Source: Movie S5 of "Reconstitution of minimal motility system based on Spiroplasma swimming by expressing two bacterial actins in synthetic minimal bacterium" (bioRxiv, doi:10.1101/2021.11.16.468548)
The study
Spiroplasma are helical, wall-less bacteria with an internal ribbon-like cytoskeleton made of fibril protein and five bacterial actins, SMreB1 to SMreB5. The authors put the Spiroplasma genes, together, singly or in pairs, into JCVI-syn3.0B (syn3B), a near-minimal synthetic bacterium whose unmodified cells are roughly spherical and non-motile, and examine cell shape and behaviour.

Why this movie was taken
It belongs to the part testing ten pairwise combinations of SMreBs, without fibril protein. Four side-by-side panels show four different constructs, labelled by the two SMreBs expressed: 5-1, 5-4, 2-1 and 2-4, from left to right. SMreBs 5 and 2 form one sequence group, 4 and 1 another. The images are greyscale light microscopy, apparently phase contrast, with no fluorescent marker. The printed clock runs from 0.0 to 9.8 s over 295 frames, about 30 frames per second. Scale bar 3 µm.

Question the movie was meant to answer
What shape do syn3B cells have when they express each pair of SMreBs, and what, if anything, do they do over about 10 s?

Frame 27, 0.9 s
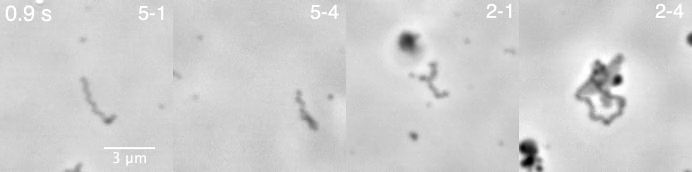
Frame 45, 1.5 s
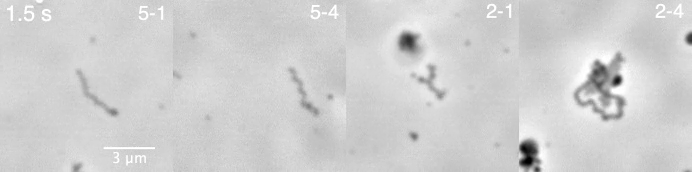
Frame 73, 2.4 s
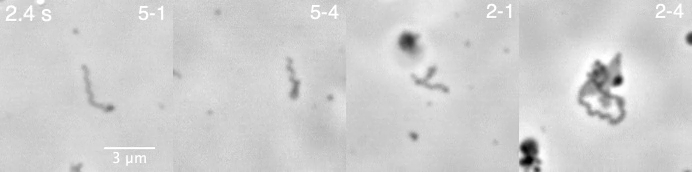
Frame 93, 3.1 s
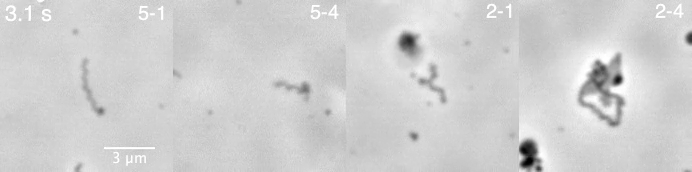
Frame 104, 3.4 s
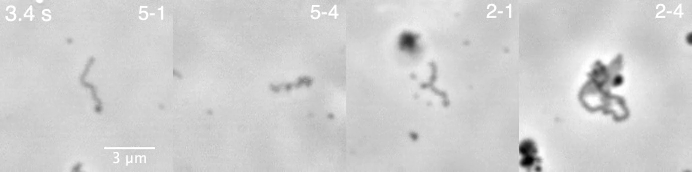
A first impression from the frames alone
Kinks seem to keep starting at the same cell end, through a complete fold and a turn. Seen: before the fold most bends travel toward the lower, trailing end (about 1.1-2.2 s). After it they run from the left, leading end to the right (3.6-9.8 s). The first arm to reappear lies on the side where the upper arm was last seen. Inference: the cell has a lasting polarity without fibril, perhaps from filament orientation, uneven SMreB4 or an inherited old pole. End identity is uncertain through the clump at 2.7-2.8 s, and very early bends are less clearly ordered.

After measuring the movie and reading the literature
Two-actin cell sends its bends one way
In one synthetic bacterium given only two Spiroplasma actins, all 18 measured body bends ran from the leading end to the trailing end over 10 seconds, but a cell with a fluorescent version of the same pair sent bends both ways, so this is one cell's behaviour and not shown to be a rule.

No second untagged 5-4 cell was available, and the tagged version of the pair went both ways. What follows is therefore about one cell.

Spiroplasma swim by sending kinks, boundaries between left- and right-handed helix, from front to tail. In native cells this is usually linked to a tapered front pole holding a dumbbell structure; cells mostly swim tip first and sometimes reverse. The question is whether a cell given only SMreB5 and SMreB4 keeps a preferred kink direction.

This cell does. Midline tracing turns the movie into clear parallel stripes. All 18 of 18 travelling bends run from head to tail at a median 6.1 µm/s. Backwards playback flips this to 0:18 and frame shuffling leaves about one each way. Bends of both signs behave alike, and the cell moves head first. The early bends, which the first reader found disorderly, fit too. Many bends are first detected inside the cell, so direction is better established than a start at the very tip.

The weak link is the clump at frames 81-88. Arm positions on either side make it likely that the left-hand end afterwards is the former upper end. The tail end is slightly darker on both sides of the clump, though not in frames 1-18. Without any identity assumption, 13 of 13 bends after the clump remain.

Does the pair itself impose polarity? The other movies do not show it. In the S7 fluorescence panel, with mCherry in SMreB5, a bend moves to the top end at frames 105-112 and later bends move to the bottom end at 143-160 and 231-242. Automatic counts for S7 are mixed, 2:4 and 5:7. The cell with fibril added gives 11:2, but folds too often to keep its ends apart. One syn3Bsw cell gives 1:4, too few to judge.

The cause is untested. A lasting difference between the ends and dynamic memory, in which the part that switched first is ready first, are about equally likely. One restart from the head side after about 0.6 s leans against memory, but recovery time is unknown. A loaded or damaged tail is possible. Old-pole inheritance and SMreB4 distribution cannot be seen here.

The paper does not report this; Fig. 3B shows only a coloured footprint of the cell's path. Work in M. capricolum reported irregular kink starts and suggested that the dumbbell may place them at the cell end; a 2026 review offers an asymmetric SMreB5 sheet as another source of asymmetry. This single cell is a lead on that question, to be settled with marked ends and many untagged 5-4 cells.

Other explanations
1. Short-term memory, not structure (about 35%): the part that switched first is ready first. For: bends often follow within 0-0.3 s. Against: one restart from the head side after about 0.6 s with little curvature; recovery time is unknown, so not excluded.
2. Asymmetric load or damage at the tail (about 15%). For: tail end darker in four of five windows, dark tail spot in frames 245-262. Against: frames 1-18 show no excess but the same direction.
3. A run of one direction in a cell that would reverse later (about 15%). For: reversals occur in S7 and in native Spiroplasma. Against: 18 of 18 here, but successive bends need not be independent.
Separate from cause: identity swap in the clump (about 15%); this would make it one direction before and the opposite after, leaving 13 of 13 after the clump.
Tracking or projection artefact (<3%): the bends are plain in raw frames, reversed playback flips the count, and the same method shows both directions in S7.

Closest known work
Nearest: PMC5289999 (opened): S. eriocheiris has a tapered tip; 30 of 35 swimming cells moved tip first, kinks run front to tail, with reversals. Same: one-way kinks and head-first movement. Differs: native cell with dumbbell, fibril and several SMreBs. Left as new: one 5-4 cell, without fibril, that keeps a kink direction for 18 of 18 bends.
PMC9663586 (opened by keyword): SMreB/fibril in M. capricolum; kinks initiated irregularly, no dumbbell, no efficient motility; suggests the dumbbell may be needed to place kinks at the cell end. Differs: this cell is orderly and moves.
PMC8432965 (opened by keyword): kinks start at the tapered end, the dumbbell may give directionality, reversals occur. Native cells and model.
PMC13310577 (opened by keyword): 5-4 syn3 cells with travelling kinks; no count of start ends in the passages read.
PMC13310574 (opened by keyword): review; symmetry breaking could come from the dumbbell and/or an asymmetric SMreB5 sheet. Hypothesis only.
PMC9710875 (opened by keyword): published source paper; no end-bias passage found.
Shaevitz 2005 (not opened, cited in the above) is the primary kink paper.

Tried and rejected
A frame-pair direction index was discarded because its shuffled null was too wide (sd 0.66). Duplicate-frame artefact rejected. S7 phase counts (5:7) are not relied on alone because of end jumps over 8 px and three tracking breaks. S7 fluorescence automatic fits (2:4) merge opposite bends, so peak positions were read frame by frame; frames 97-104 there were not used because tracing truncates at 101-104 and the bend jumps between frames 100 and 101. S8 (11:2) is not used as a repeat because of 19 breaks. The 5-1 bias (9:1) is not counted as a repeat. S1 cells give too few events; Spiroplasma B tracking ended at 74 frames. Checks carried no result.

